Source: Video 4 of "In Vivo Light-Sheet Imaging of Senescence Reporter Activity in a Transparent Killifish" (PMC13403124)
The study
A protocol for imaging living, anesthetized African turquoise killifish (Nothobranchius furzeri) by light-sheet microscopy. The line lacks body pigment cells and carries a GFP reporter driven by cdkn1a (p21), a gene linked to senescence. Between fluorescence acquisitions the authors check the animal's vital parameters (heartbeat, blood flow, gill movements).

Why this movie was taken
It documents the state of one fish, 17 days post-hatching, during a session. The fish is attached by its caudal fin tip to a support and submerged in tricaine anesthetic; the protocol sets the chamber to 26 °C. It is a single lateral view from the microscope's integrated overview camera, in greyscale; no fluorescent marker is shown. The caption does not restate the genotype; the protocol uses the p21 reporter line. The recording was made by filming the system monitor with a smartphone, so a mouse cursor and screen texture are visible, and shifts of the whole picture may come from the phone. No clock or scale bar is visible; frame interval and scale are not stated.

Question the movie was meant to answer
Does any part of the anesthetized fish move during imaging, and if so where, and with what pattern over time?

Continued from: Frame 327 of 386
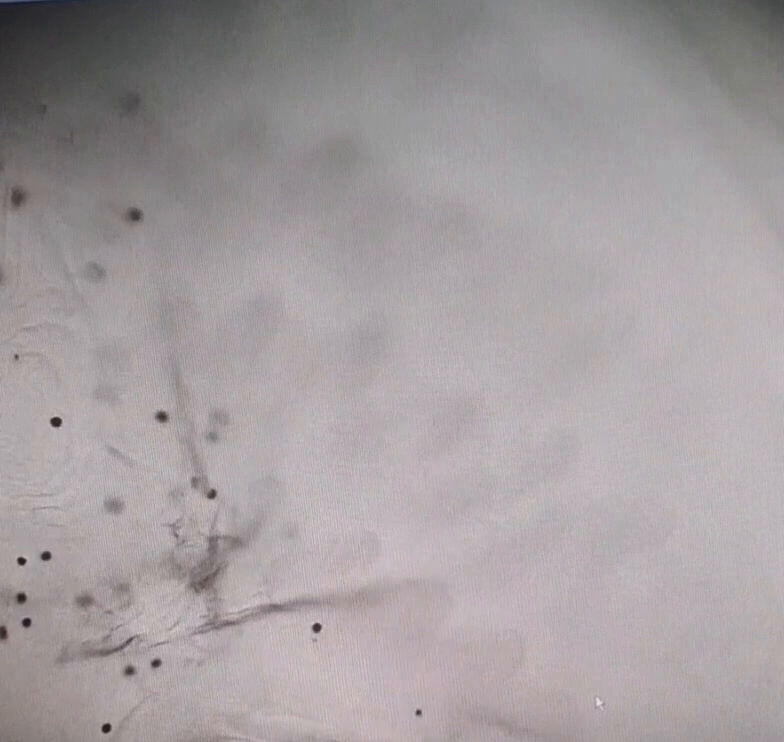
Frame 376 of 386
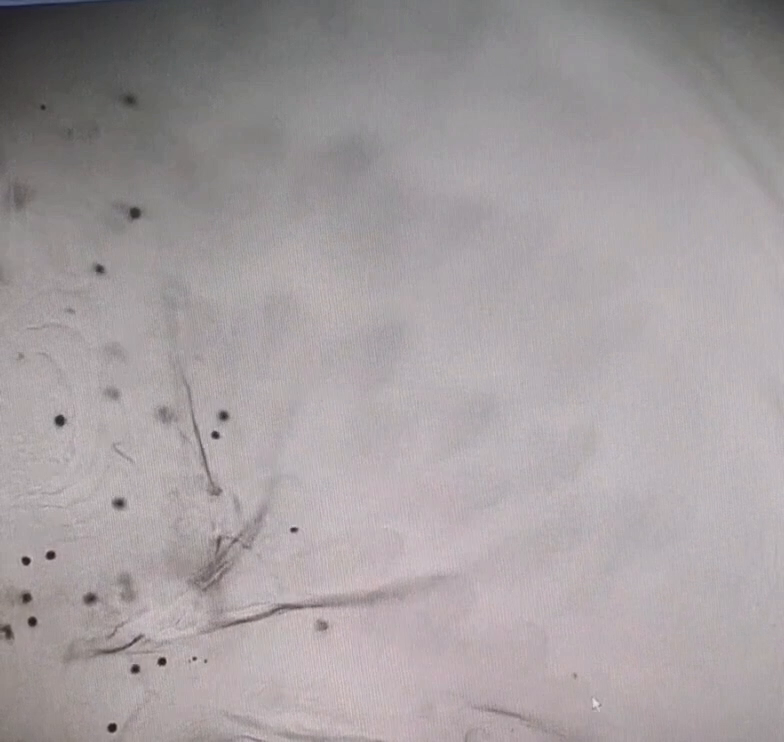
The gill region takes one of its longest pauses and then begins a sixth stroke. From about frame 327 to 360 the lobes, skin bodies and fringe hold close to their resting places, with no twitch and no fast pulsing. From about frame 361 the lobes and skin move out again; by frame 376 the lobes are most of the way to their usual farthest position, and the fold, its neighbouring pair and the small body past the junction are sharp.

The stillness between strokes shows that the movement comes in separate beats and is not a continuous drift of the fish. It also fits tricaine: the swimming muscles in view stay quiet while a slow ventilatory drive persists. At frame 368 the pair is already clear while the body below the thin band is still fairly crisp, and by frame 376 that body has blurred, so the surface passes through several depths as it swings. Whether blood flows through the filaments between beats cannot be seen, because they remain out of focus.

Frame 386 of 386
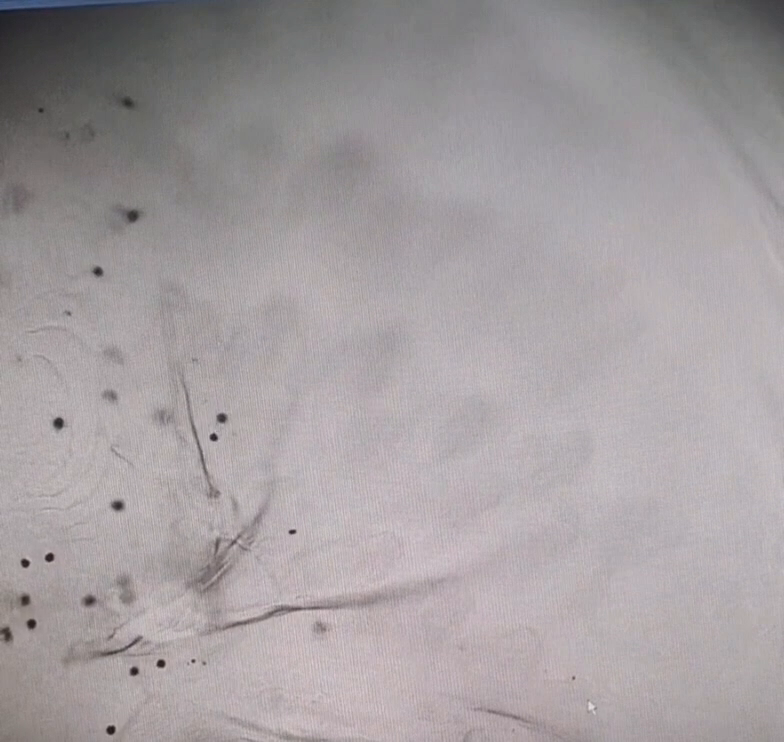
The gill region ends the movie at the far limit of its sixth outward swing, and no return is recorded. The lobes have reached their farthest position by about frame 380 and change little after that, while the round bodies on the skin are still sliding the last part of their way. Several lobes now show clearer outlines, and one appears below the thin band. Their separate rounded tips and fan-like rows fit gill filaments under a transparent gill cover better than overlapping scales, although no inner structure such as lamellae can be resolved.

Across the movie this region has made five full strokes and started a sixth, each with a slow swing out, a hold, a quicker swing back led by the lobes, and a pause. Breathing movements are therefore the most likely activity of this anesthetized fish. No swimming twitch was seen. No heart or vessel is recognised, so the movie shows neither that the heartbeat and circulation continued nor that they stopped.

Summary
In an anesthetized killifish, tricaine blocks voltage-gated sodium channels and quiets motor nerves and skeletal muscle. Under suitable anesthesia, the heart's pacemaker cells keep blood moving, and gill ventilation can continue from hindbrain and cranial nerve activity, but slows as anesthesia deepens (PMC8225024, PMC11458748). This movie most likely shows that ventilation.

Soft lobes fan out in rows beneath a spotted, transparent surface, and are probably gill filaments under the operculum. With no clock, times are frame numbers. Lobes and surface swing out together, hold, swing back and pause: halfway out near frames 23, 108, 179, 233, 293 and 367, and back near 50–55, 132–137, 196–200, 256–259 and 317–322. The lobes travel about half their width, roughly twice as far as the round bodies on the skin. On every return they lead the skin by about three to five frames. The fold and the bodies sharpen and blur with the swings because the surface also changes depth. Between strokes no twitch or faster beat is visible.

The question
Yes, part of the fish moves. The gill region moves rhythmically, with five full strokes and the start of a sixth, about 55 to 85 frames apart. If the file plays at 25 to 30 frames per second, that is roughly one stroke every two to three seconds, but the true interval is not stated. The swing back is generally quicker than the swing out, most clearly in the lobes.

Phone movement is excluded as the main cause, because the cursor does not follow the swings. Operator refocusing could sharpen and blur layers, but does not explain why the lobes move farther than the skin, return first each time, and take a slightly different path back. Passive rocking of the head cannot be fully excluded. Which limit is open and which is closed cannot be told. No heart or vessel is recognised and the filaments are out of focus, so heartbeat and blood flow remain untested here.

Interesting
1. The lobes lead the skin on all five returns (frames 50, 132, 196, 256, 317) but keep in step with it on the way out. This could mean that arch and opercular muscles act separately, or that the wall recoils late. Confidence in the lead is high, in the cause low. Filming the operculum's free edge and the filaments in focus, with a clock, would help.

2. The pauses vary, from about 15 to more than 30 frames. Depressed or intermittent hindbrain drive under tricaine is a guess. Recording ventilation at several tricaine doses and during washout would test it; longer counts are needed before calling the rhythm irregular.

3. Compact round bodies ride with the moving surface at several depths (clearest in 189 and 386). They could be residual pigment cells with aggregated granules, trapped bubbles or adherent particles. I cannot choose. Rinsing the mount and applying a pigment-dispersing hormone would separate these; either could matter as background to the GFP reporter. The swings matter too: imaging near the gills would blur unless timed to the pauses.

